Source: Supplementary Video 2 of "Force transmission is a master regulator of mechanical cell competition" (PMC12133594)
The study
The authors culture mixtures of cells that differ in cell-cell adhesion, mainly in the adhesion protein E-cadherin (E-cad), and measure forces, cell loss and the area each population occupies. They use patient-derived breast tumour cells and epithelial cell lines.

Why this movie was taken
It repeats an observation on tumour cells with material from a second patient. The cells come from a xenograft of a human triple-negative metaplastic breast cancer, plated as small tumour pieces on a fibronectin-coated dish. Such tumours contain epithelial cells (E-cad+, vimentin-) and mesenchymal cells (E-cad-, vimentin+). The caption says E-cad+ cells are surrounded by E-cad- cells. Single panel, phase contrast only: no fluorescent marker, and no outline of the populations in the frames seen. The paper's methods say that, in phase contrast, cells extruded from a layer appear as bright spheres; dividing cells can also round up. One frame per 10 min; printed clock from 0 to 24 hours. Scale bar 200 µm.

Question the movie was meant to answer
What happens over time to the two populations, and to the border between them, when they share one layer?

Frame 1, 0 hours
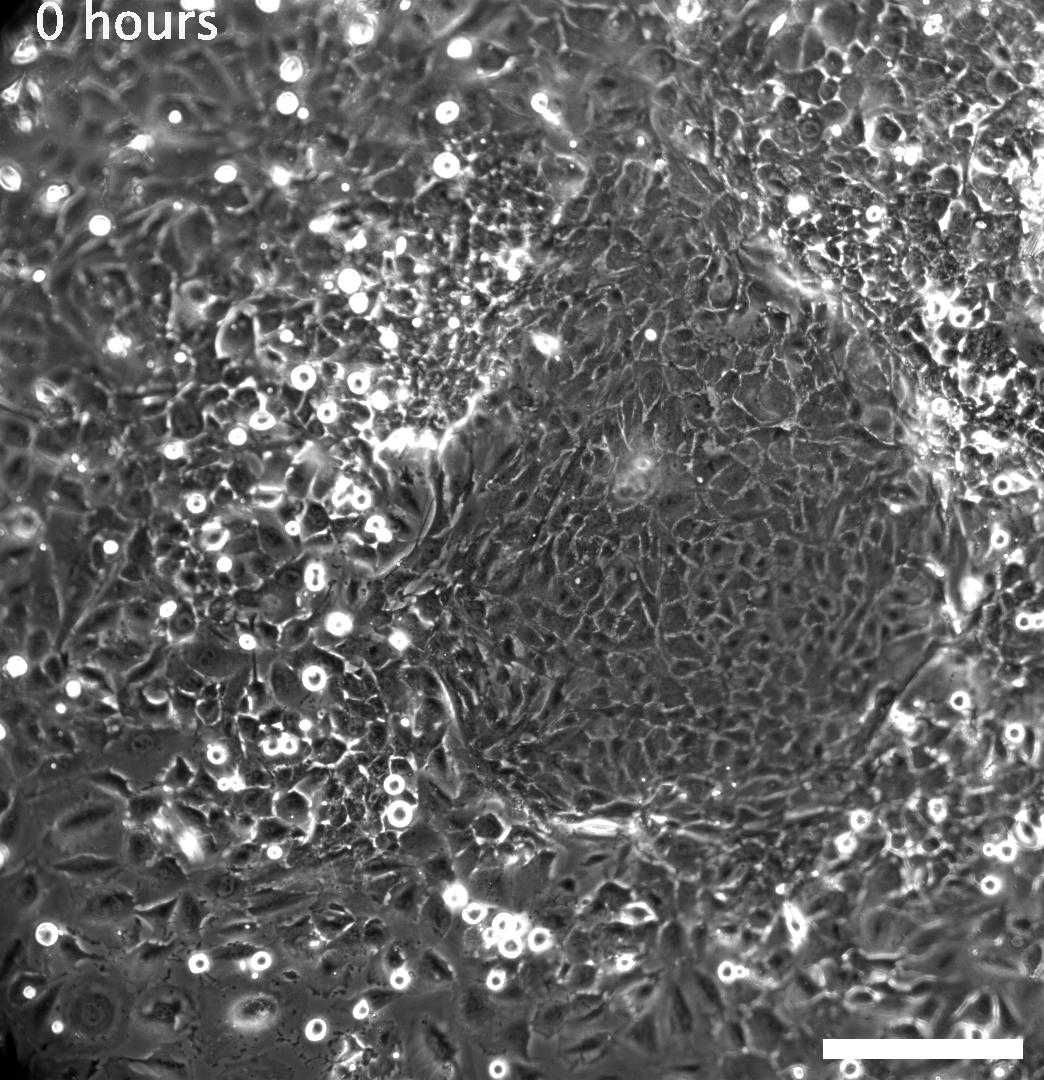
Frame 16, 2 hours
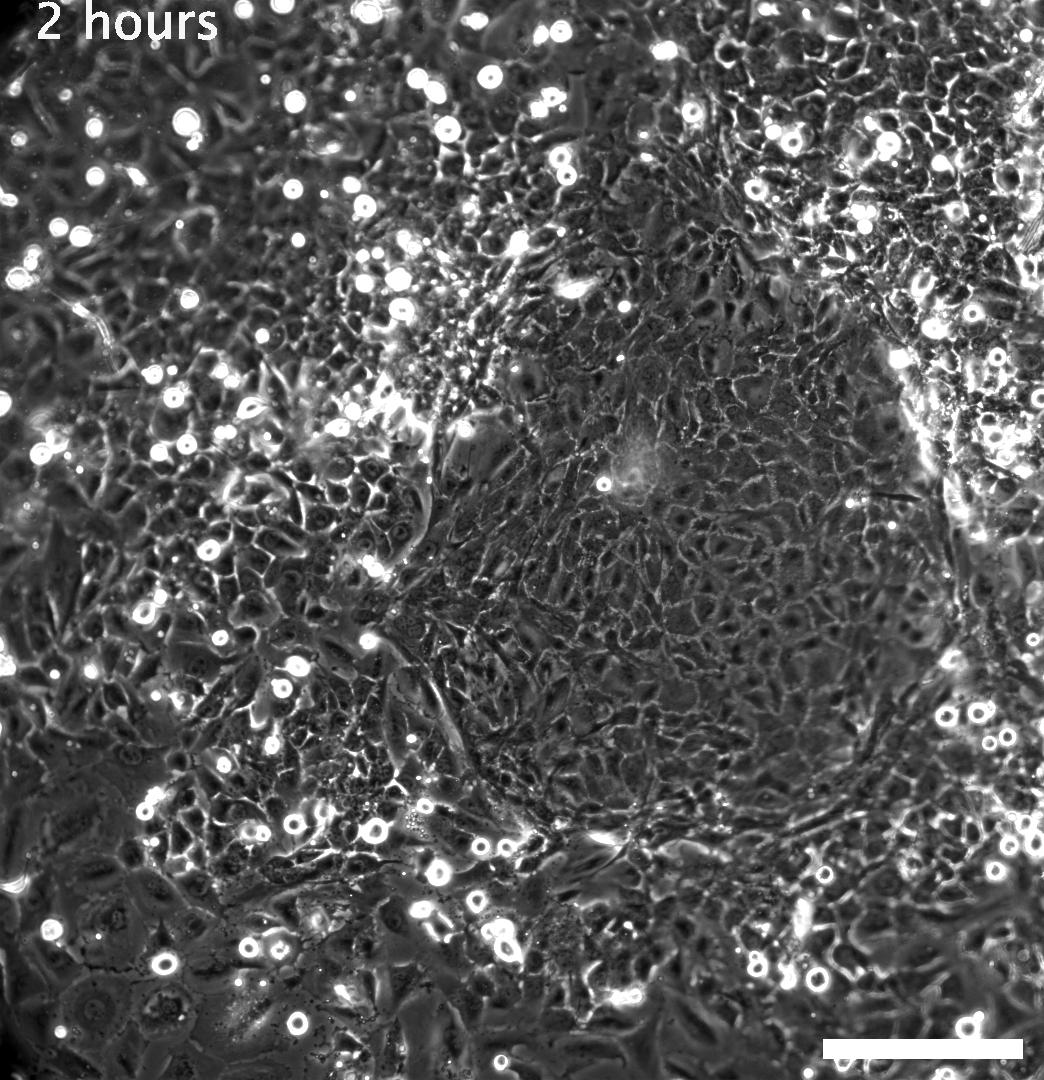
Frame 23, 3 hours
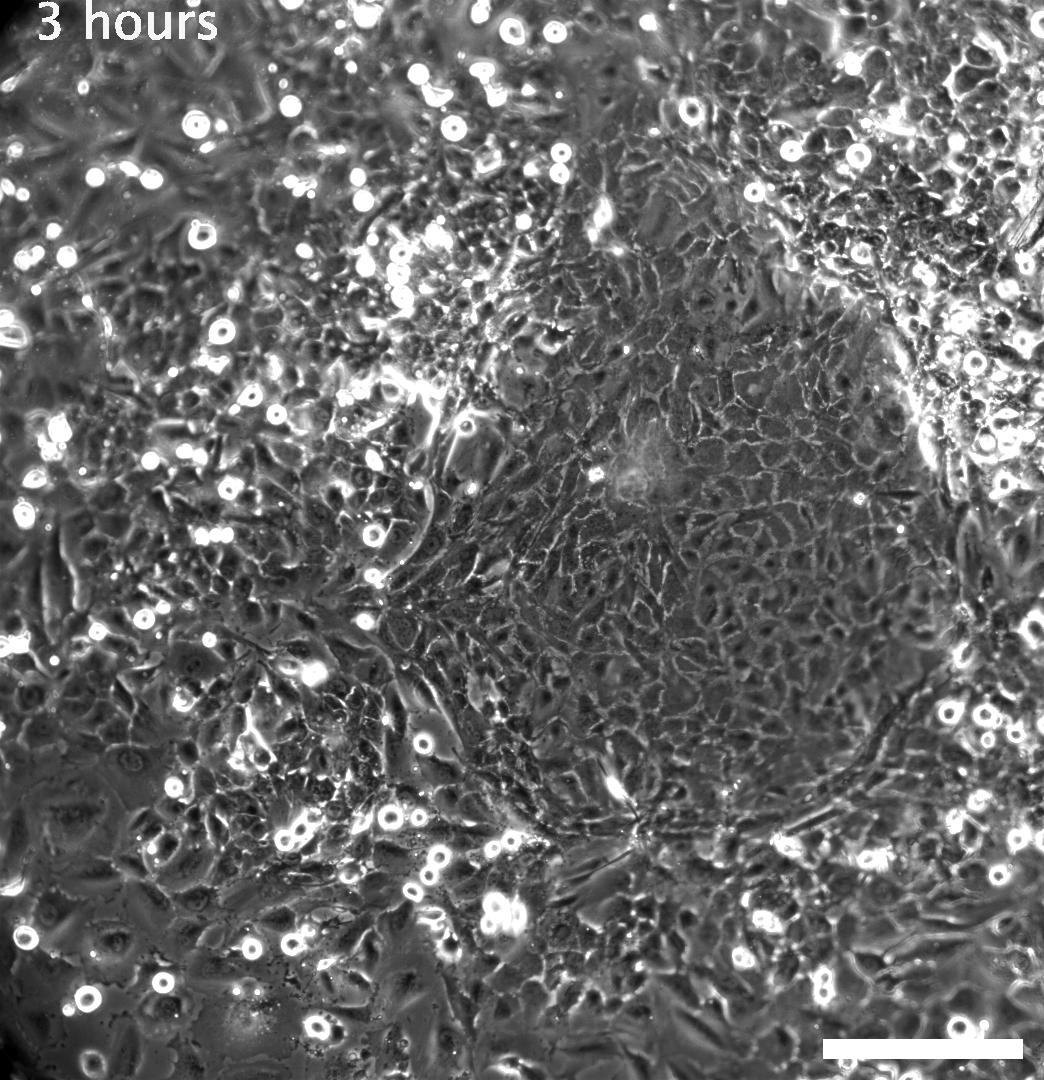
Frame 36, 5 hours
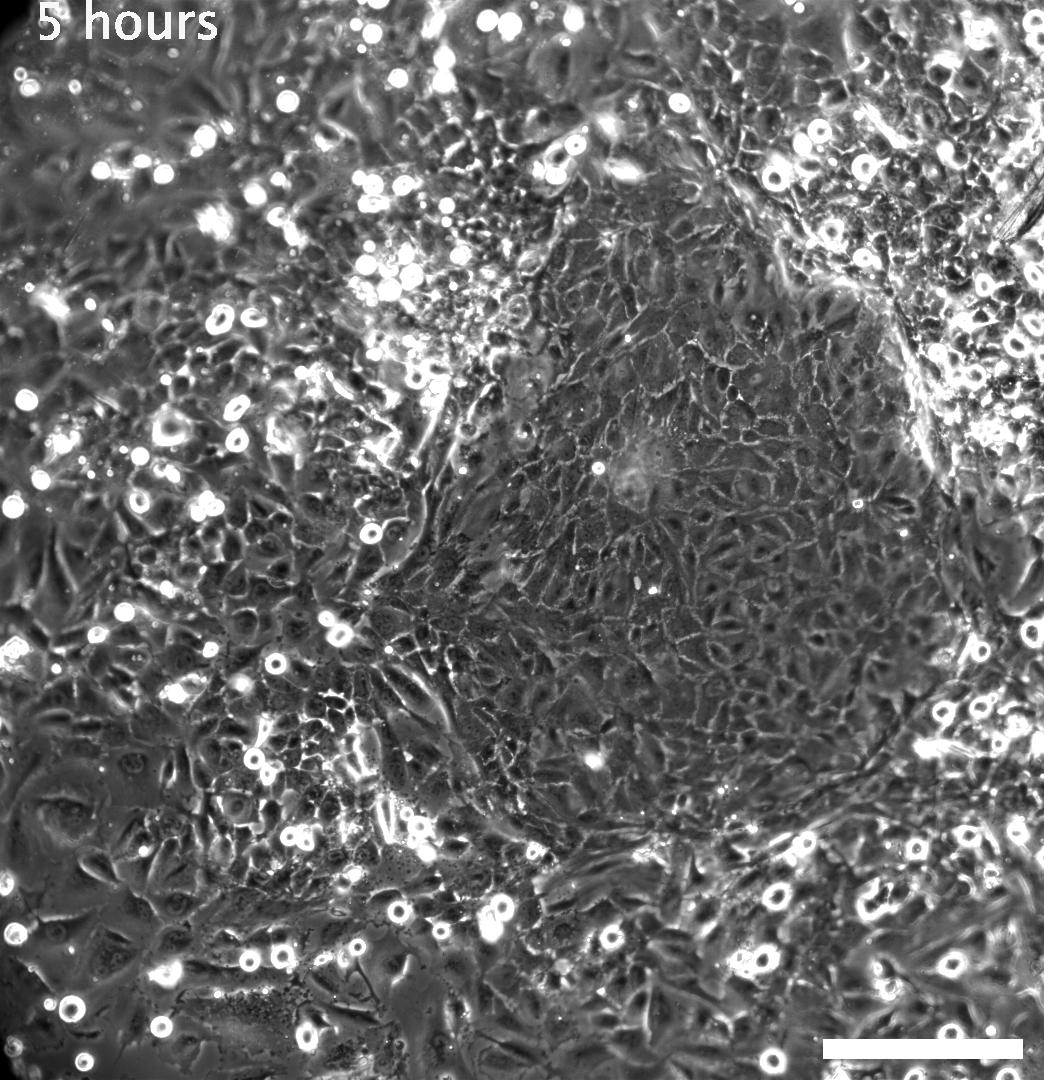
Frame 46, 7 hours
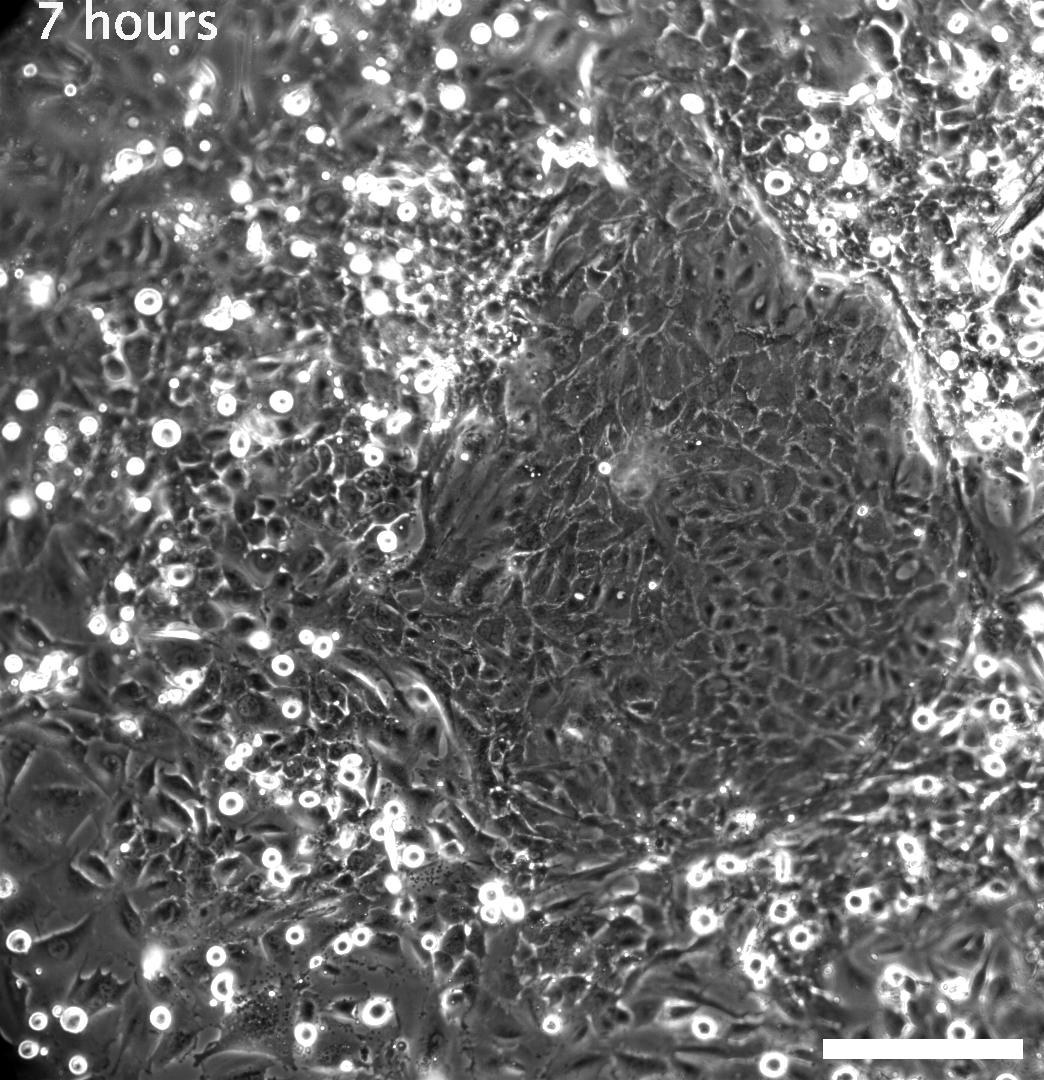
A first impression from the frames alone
Where outside cells are lost most visibly is not where the island gains most ground. Seen: the zone beyond the upper-left flank holds the densest rounded cells, blebbed masses and debris for most of the movie, yet this edge advances least (about 15-40 µm in the notes). The right and lower edges, with fewer spheres beside them for much of the time, advance about 60-70 µm, and the left tip front goes farthest. If the island simply filled space vacated by dying neighbours, local loss should predict local advance. Inference: bright spheres may mark crowded outside cells that resist the border, so loss could follow from resistance. Alternatively, the island may advance where outside cells yield by thinning or sliding without rounding. A third option is that spheres pile up where they stick rather than where they form.

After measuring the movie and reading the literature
Tumour island's advance does not follow neighbours' loss
In one film of one island of breast-tumour cells, the places where most neighbouring cells rounded up were not the places where the island gained most ground; advance went along instead with outward movement of the neighbouring layer, though a second film did not repeat that last link.

Limits first. This is one island. There is no marker, no stress map and no perturbation, so sphere identity and cause are untested. The link between outside flow and advance did not repeat in the first-patient movie.

The island grows unevenly. Its upper-left flank gains only about 17-20 µm in 24 hours while the left tip gains 100-164 µm and the lower edge 64-93 µm; my segmentation and the authors' outlines in Supplementary Fig 1C agree on this. They disagree on the right and lower right (20-97 µm).

The slow flank does lie beside a bright, sphere-rich zone, but upper right is brighter and right equal. New roundings are only slightly more frequent at upper left (29 per 10^4 µm2 per day) than at right, lower right, bottom and lower left (23-26); the tip has fewest (10). The detector misses more events in the bright zones, which would hide the mismatch rather than create it.

If the island simply filled space left by lost neighbours, rounding should go with advance. With 440 events, 0 of 12 settings show a positive relation and 0 of 12 with the authors' outlines. A time-lag test is null, while a planted link of similar size is recovered at r 0.84. The opposite claim, that loss marks resistance, is not established either: only 4 of 12 settings pass, and none of 4 without tip and apex.

What co-varies with advance is outward movement of the outside layer: 7 of 7 distance bands positive, rho 0.52-0.72, though only 2 of 7 at p 0.03; 9 of 9 positive with the authors' outlines, 6 of 9 at p 0.03; both halves of the movie agree and the flow measure recovers a known shift. This fits the reader's second option, yielding by sliding. But a moving border also carries its neighbours; flow leads by 3 h in only 1 of 5 lags. Some sectors break the rule: at upper left, outside cells move about 34 µm, more than the border. Starting density predicted nothing. In Video 1 the pocket with least advance has high outward flow, and a fast box has inward flow.

The paper draws the uneven outlines, and shows interface elimination, compressed E-cad- cells and interface fluctuations as averages; in what I read it does not compare local gain with local loss. Boundary motion coupled to tissue flow is known from colliding monolayers (PMC9276766). What is left is a modest descriptive case: around this island, local loss does not locate local gain.

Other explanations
1. Local space filling after local loss decides where ground is gained: predicts a positive link. 0 of 12 settings positive, 0 of 12 with the authors' outlines, lag test null with a working positive control. About 10%. Loss may still be needed for the island as a whole, and lost cells that never become bright spheres would be missed.
2. Spheres mark outside cells that resist and are lost for that reason (reader's first option): predicts a firm negative link. Signs are negative but only 4 of 12 settings pass, and 0 of 4 without tip and apex. Supported by appearance at upper left and in the Video 1 pocket. About 20%.
3. Spheres pile up where they stick: tracked spheres move a median of 13-27 µm and new events are also frequent at upper left, so long-range import is unlikely while tracked; local retention likely adds to the bright mass. About 20% as part of the appearance.
4. Island-autonomous advance, tip cells leading: island flow just inside the border is highest near 160-180°, but 20-100 µm inside, flow does not clearly predict advance (rho 0.12-0.33). About 30%, not excluded.
5. Detection or optics: recall is worst at slow sectors; correcting strengthens the mismatch.
6. Dividing cells counted as loss: cannot be separated without a marker; events >=90 min have the same sign, events >=3 h give -0.25 to 0.

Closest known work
Nearest opened: PMC9276766 (passages), colliding monolayers whose boundary moves from high to low cell density, boundary velocity against density gradient r -0.47. Same: border motion tied to flow of both tissues. Differs: genetically identical tissues, no loser elimination. Left as new: a descriptive local comparison of rounding, flow and border gain around one tumour island; its density rule was not confirmed here.
PMC12133594 (opened): same movie, interface elimination, compressed E-cad- cells; no local comparison found.
PMC4848481 (abstract only): compaction kills scribble-knockdown losers. Same: crowded losers die. Differs: no border map in the abstract.
PMC11378474 (abstract only): crowded epithelia jam or extrude live cells. Same: crowding and loss. Differs: no competing border in the abstract.

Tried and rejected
First sphere detector, rejected by injection. Global drift: about 8 px by registration, starburst landmark within about 10 px with weak matches; too small to reorder tip and upper left. Starting density of dark bodies: null, proxy not validated. Outside convergence: weak. Rounding-advance time lag: null in both detectors. Strong inverse law between rounding and advance: dropped, depends on the tip. "Outside cells stay put at upper left" from my first version: dropped, they move about 34 µm. Texture border fails at the narrow apex, so tests were repeated without it.

